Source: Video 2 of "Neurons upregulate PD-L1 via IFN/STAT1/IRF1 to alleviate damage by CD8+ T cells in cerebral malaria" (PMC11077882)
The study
The authors use mice infected with Plasmodium berghei ANKA, a model of cerebral malaria (ECM), and cell cultures to examine how CD8+ T cells and neurons affect each other, and the part played by interferons and PD-L1.

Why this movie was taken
It is one of three live recordings of T cells and neurons cultured together. Primary cortical neurons from newborn mice were grown for about 2 weeks, then CD8+ T cells purified from the spleens of infected mice (days 5-8) were added, at 2 to 5 T cells per neuron according to the methods. Single grey transmitted-light view; no fluorescent marker is visible and no cell is labelled. The methods give one picture every 30 s for 4 h on an EVOS M7000; whether this clip covers the full 4 h is not stated. No clock or scale bar is visible in the frames supplied.

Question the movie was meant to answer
How do the T cells behave around the neurons and their processes, and does the appearance of the neurons or processes change over time?

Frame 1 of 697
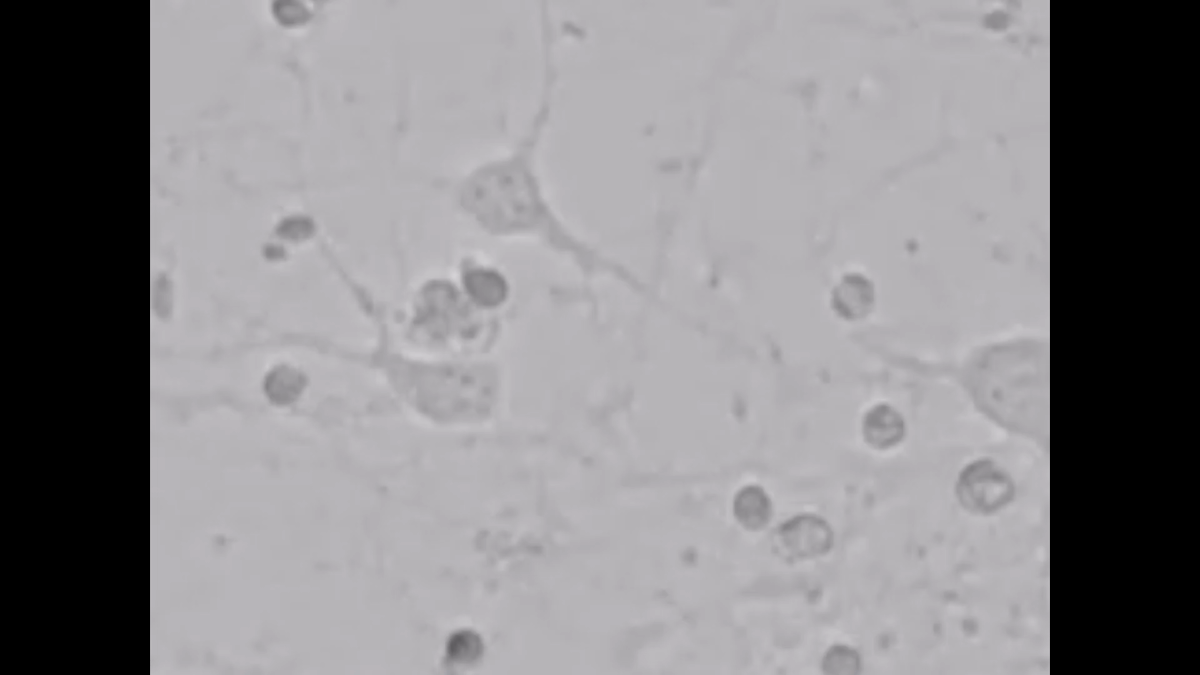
This culture brings together two cell types that meet rarely in a healthy brain: cortical neurons, grown for about two weeks until they have extended dendrites and axons, and splenic CD8+ T cells primed during *P. berghei* infection. CD8+ T cells crawl as polarised cells and scan surfaces for peptide on MHC class I. Recognition typically stops them and can trigger perforin and granzyme release and interferon-γ secretion. Neurons normally display little MHC I; in other work, interferon raises it, along with PD-L1, which restrains T cells through PD-1. No parasite antigen is stated to have been added, so any contact could be antigen-specific, adhesive or incidental.

At the start, three neurons look structurally intact, with smooth, flattened cell bodies and tapering, continuous processes over a faint neurite mesh. The small, compact cells scattered among them are probably T cells, mostly round and so not obviously polarised for crawling. Some already lie close to neurons: one elongated cell, with a small body beside it, sits near the end of a thin process, and a dark round cell abuts a lumpy, granular cell or cluster, possibly dying, beside that same neuron's cell body. A still frame cannot separate true contact from overlap, or show whether that damage predates the T cells.

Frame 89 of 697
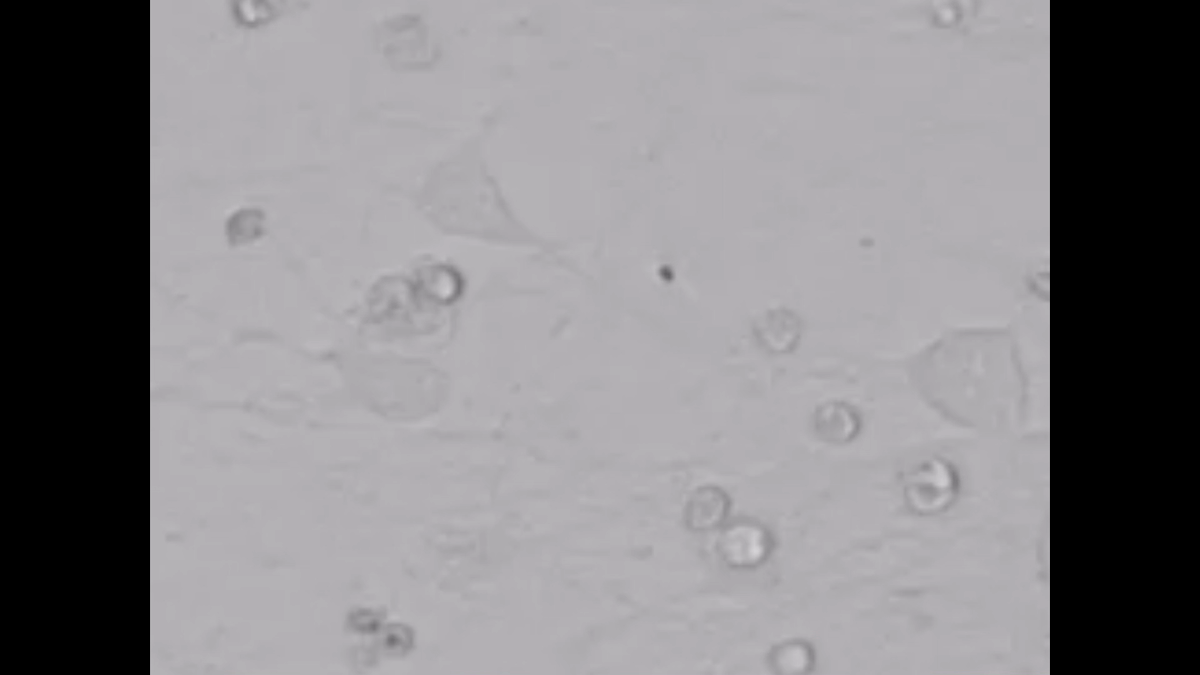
The T cells are behaving in different ways: some stay anchored, one creeps and one leaves. The elongated cell on the lower-left neuron's thin process merges its small companion into its own outline early, so that body may have been its trailing end rather than a separate cell. It then holds its place while the process proves to run on past it; staying put suggests adhesion, though not necessarily antigen recognition. The round cell below that neuron's process blurs as it moves off and out of view, so it was probably loose above the culture. The cell marked by the authors' arrow creeps nearly one and a half diameters, to just beyond the tip of the right-hand neuron's far process. Below it, a larger cell briefly turns angular while staying put, probably through actin-driven cortical activity.

The dark cell stays beside the lumpy cluster, which shows no clear further breakdown. The single cell near the lower border is now a small group, by arrival or fragmentation.

The neuronal cell bodies keep their shape. Their processes look continuous until a late focus change fades them, so this fading is not evidence of degeneration.

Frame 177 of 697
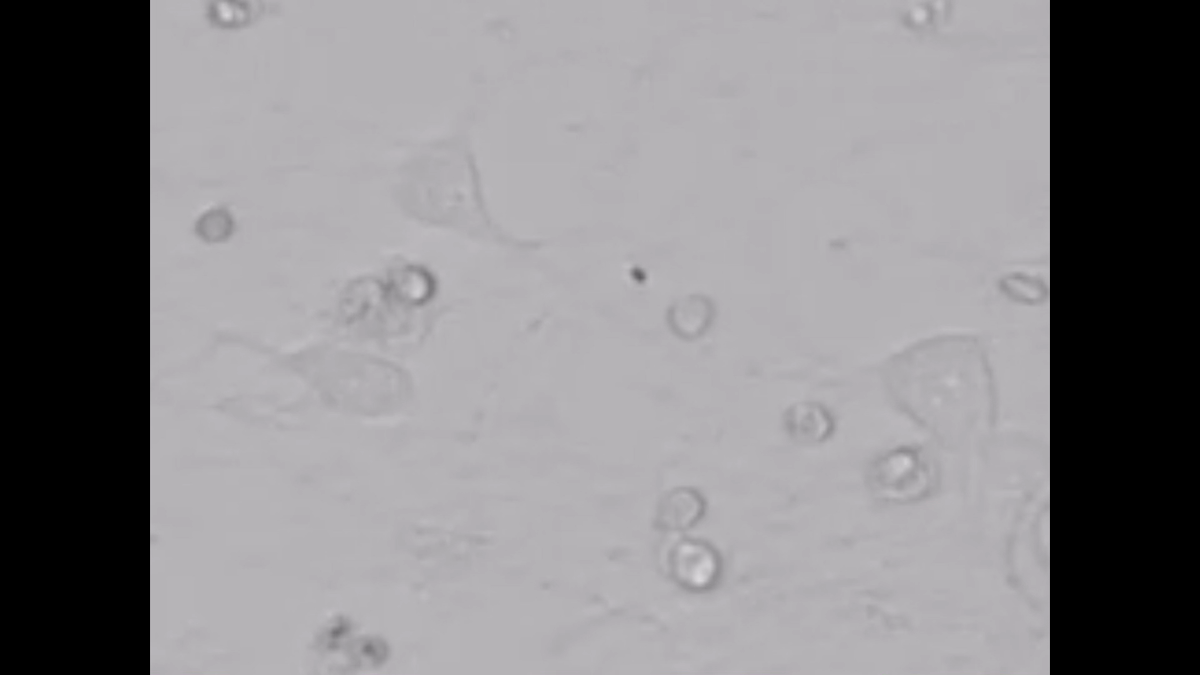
The T cells now show two behaviours, holding and slow repositioning, while another cell passes over them. This faint, granular cell goes from beside the upper-left neuron to the left edge, crossing near the lower-left neuron's thin process, and leaves without pausing. It stays blurred while the neurons are sharp, so it is probably drifting above them rather than scanning them. The anchored cell near that process has rounded up yet stays put, so it has lost polarity rather than contact. The cell the authors marked earlier inches and then, late, moves nearly a diameter toward the upper-left neuron's long process. The larger cell by the right-hand neuron shifts slightly while its outline and interior rearrange, and below, one of a touching pair swings around its partner.

The dark cell turns teardrop-shaped but keeps hold of the lumpy cluster, probably an adhesive contact. When focus returns, the neuronal processes are continuous and the cell bodies intact, confirming that the earlier fading was optical; the renewed fading is too. No neuronal injury is visible, and no neurite yet carries prominent swellings.

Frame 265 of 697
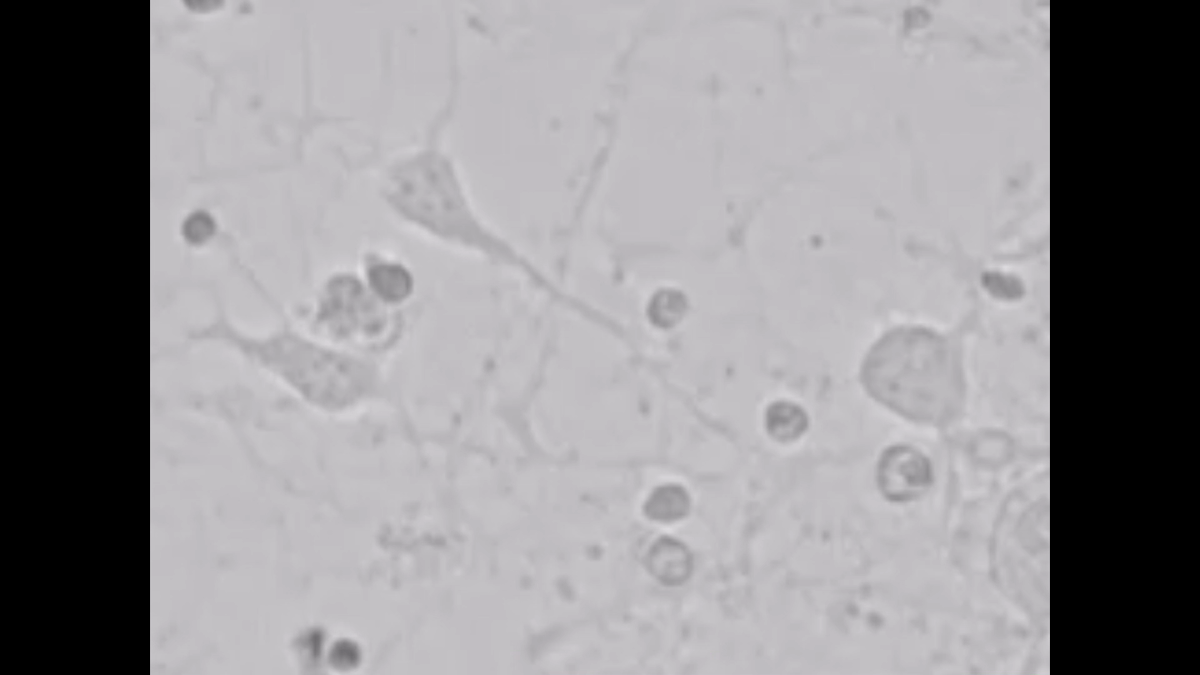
Most T cells are now holding station rather than searching. They keep their places relative to the neurons and stay largely rounded, so they are probably adherent but not crawling; resting adhesion, antigen-triggered arrest and declining cell health would all look like this. The exception is the larger cell beneath the right-hand neuron, which shifts by up to half its diameter toward that neuron's lower process, then stops while its interior keeps rearranging. The elongated cell stays against the same neuron's upper process.

A neurite that crosses the upper-left neuron's long process develops a dark swelling, which travels about one T-cell diameter along it, away from the crossing. This could be a large cargo being transported or the start of beading, a general stress response of neurites [PMC3219726]. No T cell touches this stretch.

The dark cell remains attached to the cluster, whose rounded lobes fit blebbing of a dying cell, though its identity and cause of death are unknown.

Restored focus shows the upper-left neuron's long process unbroken. The right-hand neuron's body looks rounder late on; this may be early remodelling or swelling, but the shifting focus leaves it uncertain. No process visibly breaks.

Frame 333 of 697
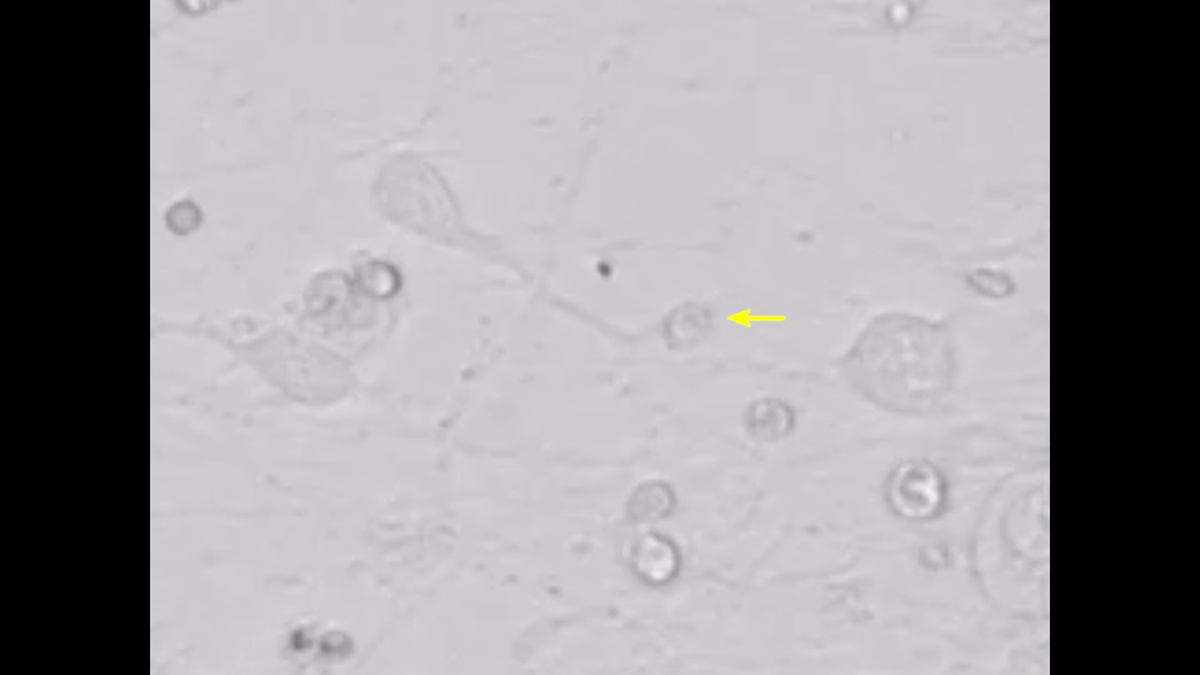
The T cell between the neurons, marked again by the authors' arrow, is moving in steps. It edges up to the far part of the upper-left neuron's long process, lingers there, then moves late by about a diameter toward the right-hand neuron. The tapering end of the process still reaches toward it, so it may be crawling along neurites, though overlap could look the same. The larger cell also moves early, by nearly half a diameter, onto the right-hand neuron's lower process, then stops. The other T cells hold their positions, including the one on the lumpy cluster.

The neurons are changing shape. The upper-left one loses its pointed upper end and becomes oval, probably as that process thins or retracts. The right-hand one turns angular, then tapers toward the T cell, which weakens my earlier suggestion of swelling. A small dark body appears at the neck of the lower-left neuron and lodges beside it; it could be debris or a bleb. On the crossing neurite the dark swelling advances slightly, then pauses, and a fainter one shows further along. None of this shows T cell damage; remodelling is equally possible. The abrupt late fading of the mesh is optical.

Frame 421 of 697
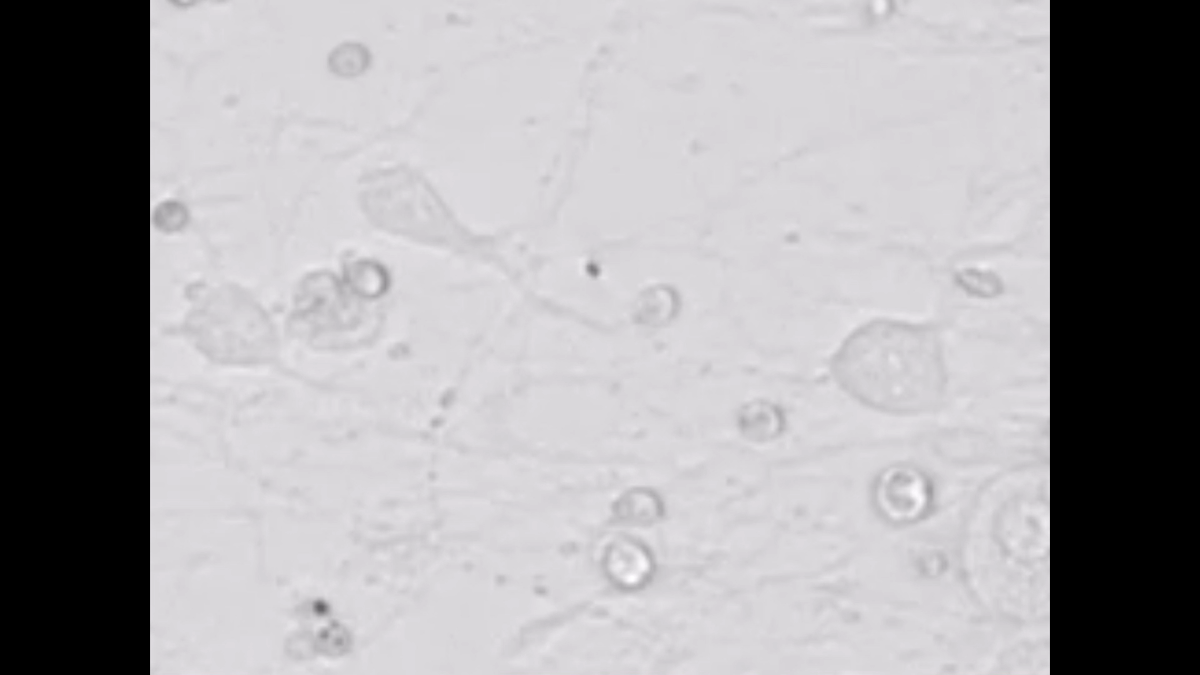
The lower-left neuron is relocating its cell body. After creeping slowly, late in the interval it narrows, then moves about half a body length away from the lumpy cluster, ending broader, with the small body still beside it and a thin trailing strand. It goes roughly along its own processes, including a fine one that passes the anchored T cell, so process shortening or actomyosin-driven translocation probably pulled it. Such movement is unusual for a settled two-week neuron; loosened adhesion or a mistaken identity is possible. The dark cell stays on the cluster, showing it was attached there rather than to this neuron. Nothing shows T cells caused the move.

The neurite crossing the upper-left neuron's process becomes beaded. Its first swelling creeps on and stops, a second travels about two T-cell diameters to join it, and more sit further along. In other work, CD8+ T cells that recognised virus-infected neurons caused axonal beading without immediate killing [PMC3219726], but no T cell touches this neurite and stalled transport could look the same.

The arrow-marked T cell jogs, then steps over half a diameter back toward the upper-left neuron's process, whose tip stays at or near it. A newly arrived round cell, probably another T cell, passes above that neuron. Most others hold, and the main processes of the other two neurons stay continuous.

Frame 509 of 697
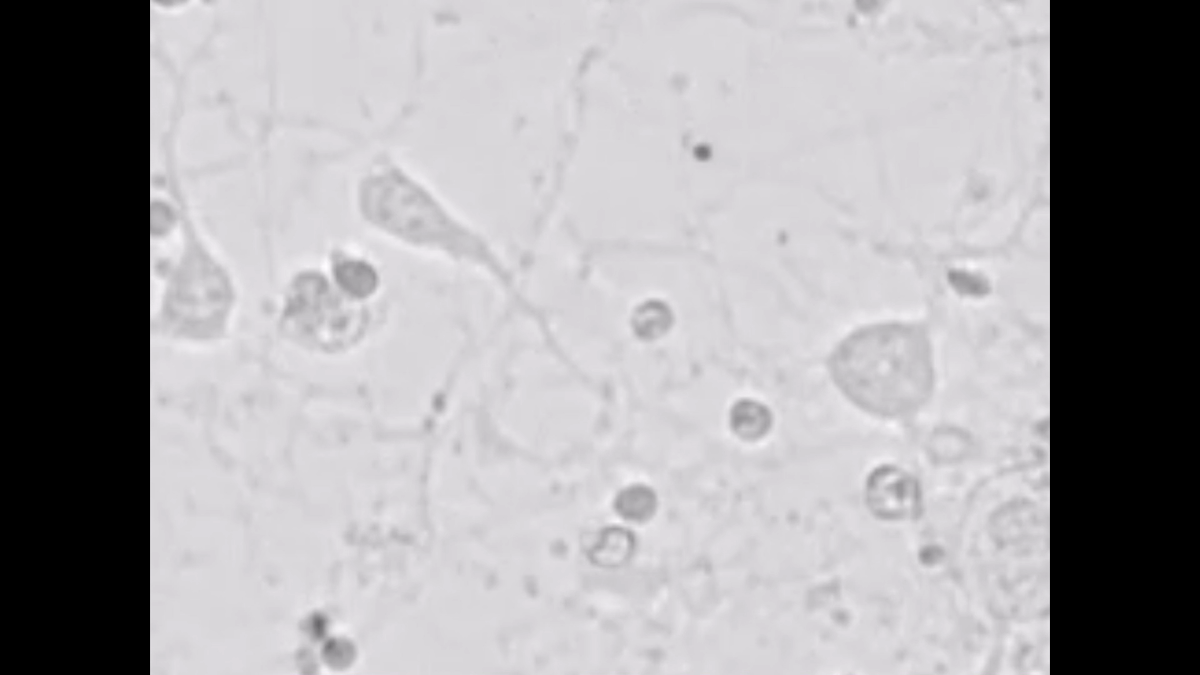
The lower-left neuron keeps translocating, then polarises: its cell body drifts further from the lumpy cluster, stops by mid-interval, and late on narrows into a teardrop whose point leads into a long, continuous process. The neuron is probably moving along this process by actomyosin contraction, possibly as its trailing adhesions release. The T cell anchored beside the process barely moves, so it probably isn't towing the neuron.

The upper-left neuron's long process is also redirecting. At first its tip reaches toward the nearest T cell; mid-interval it forks, the limb toward the T cell shrinks back, and a straighter limb running below that cell becomes the main one. Competing adhesions along the two limbs could do this.

The round cell above that neuron exits in successive hops totalling about five diameters, by crawling or drift; a small dark particle's late jump shows that unattached objects can be displaced. The lower cell of the touching pair draws closer to its partner and becomes compact and notched, through cortical contraction or declining health. Other T cells largely hold station.

The other two neurons keep intact bodies. The beaded neurite near the cluster stays continuous, with its swellings now fixed in place, so it gives no evidence of progressive fragmentation.

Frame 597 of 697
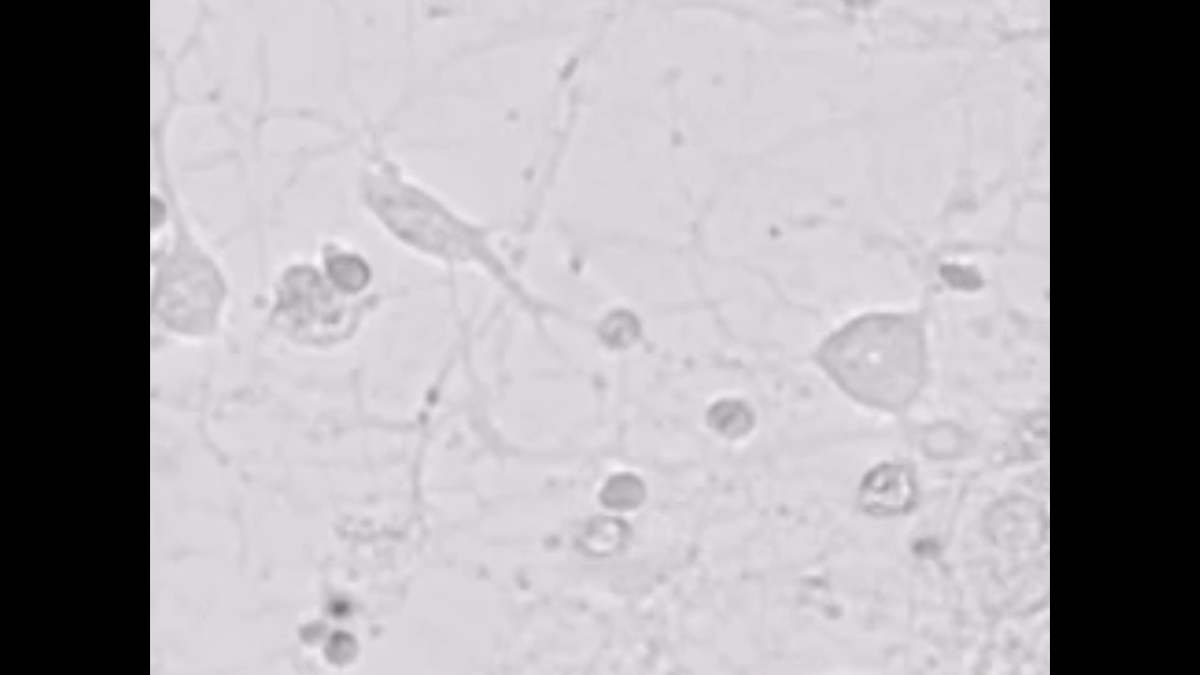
The upper-left neuron is now the one remodelling. Its teardrop body slims into a spindle as its bulk shifts into the long process, while its upper end barely moves, so the cell is probably being stretched or is shifting cytoplasm forward, perhaps by actomyosin tension. By mid-interval the process is forked: beside the straight limb, a fine limb toward the nearest T cell becomes visible. Late and fairly abruptly, the straight limb thins, shows a gap and disappears from its former path, while the fine one remains. Retraction or breakage of that limb is likely, since neighbouring cells stay in similar focus.

The nearest T cell had already crawled more than half a diameter toward the process, mostly mid-interval. It sits at the surviving limb, not the lost one, so the timing doesn't establish T cell injury.

The lower-left neuron has stopped translocating and keeps its process. The notched cell of the touching pair rounds out again before becoming irregular, so its compaction was reversible, favouring cortical activity. Other T cells mostly hold, and the beaded neurite persists without fragmenting.

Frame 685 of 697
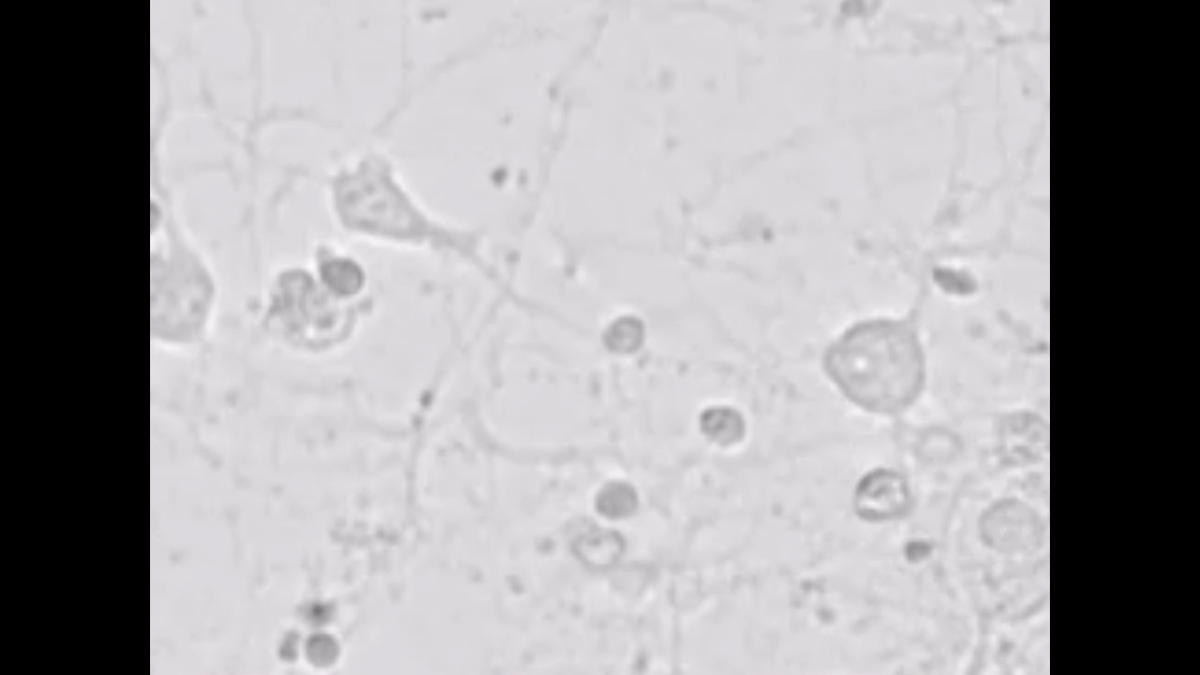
The upper-left neuron reverses its forward shift. Its spindle-shaped body holds for the first part of the interval, then draws back toward its upper end and becomes a teardrop, leaving a longer, thinner process behind. Actomyosin contraction, with changing adhesion at either end, probably drives this back-and-forth movement. The straight limb of its fork does not return even in sharp focus, so it has retracted or detached; the fine strand still running toward the nearest T cell is the other limb. Small rounded lobes stand at the neuron's upper end, perhaps blebs or the remnant of its former upper process. That T cell jogs away early, comes partly back and isn't dragged along as the neuron withdraws, so a strong mechanical link between them is doubtful.

The right-hand neuron loses its point toward the T cells and rounds up but keeps its upper process; remodelling or mild swelling could explain this. A bright round spot inside it becomes more conspicuous, perhaps a vacuole or its nucleolus at a favourable focus. The lower cell of the touching pair changes outline again and ends paler and irregular, which may be blebbing or early decline.

Other T cells mostly hold, including the one on the cluster. The beaded neurite remains continuous with its swellings in place, so neurite change here is local.

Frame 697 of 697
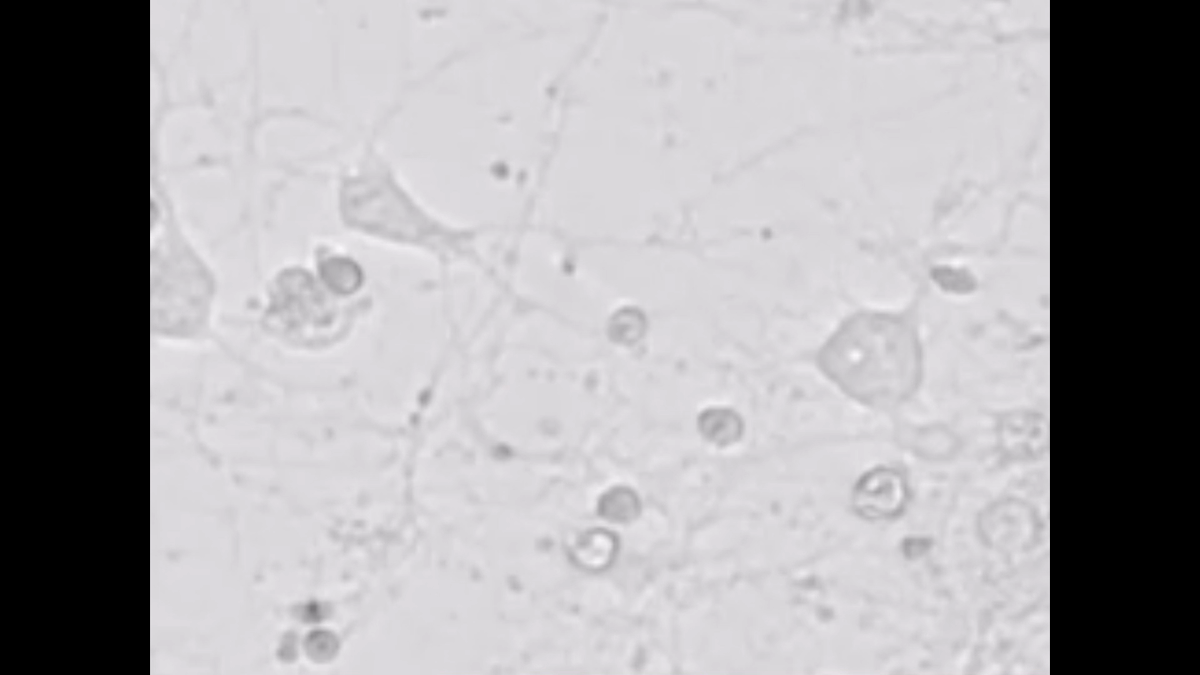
The right-hand neuron pushes its point back out toward the T cells and becomes angular again, gradually over this short interval. Its recent rounding was therefore reversible, which favours cytoskeletal remodelling over progressive swelling. The upper-left neuron stays teardrop-shaped, and its fine strand still runs toward the nearest T cell, which shifts by only about a quarter of its diameter. The lower cell of the touching pair rounds up early with a crisp outline, then ends notched again, so my suggestion of early decline now looks weaker. A small dark particle drifts past the nearest T cell and moves on, so brief proximity here need not mean binding.

The recording ends with most T cells stationary, one still attached to the lumpy cluster, and the three followed neurons with intact bodies. The upper-left one has lost a limb of its long process, and a nearby neurite is beaded but not fragmented. No neuron visibly lyses. Without viability markers or a neuron-only comparison, neither sublethal injury nor a T cell role in these changes can be judged.

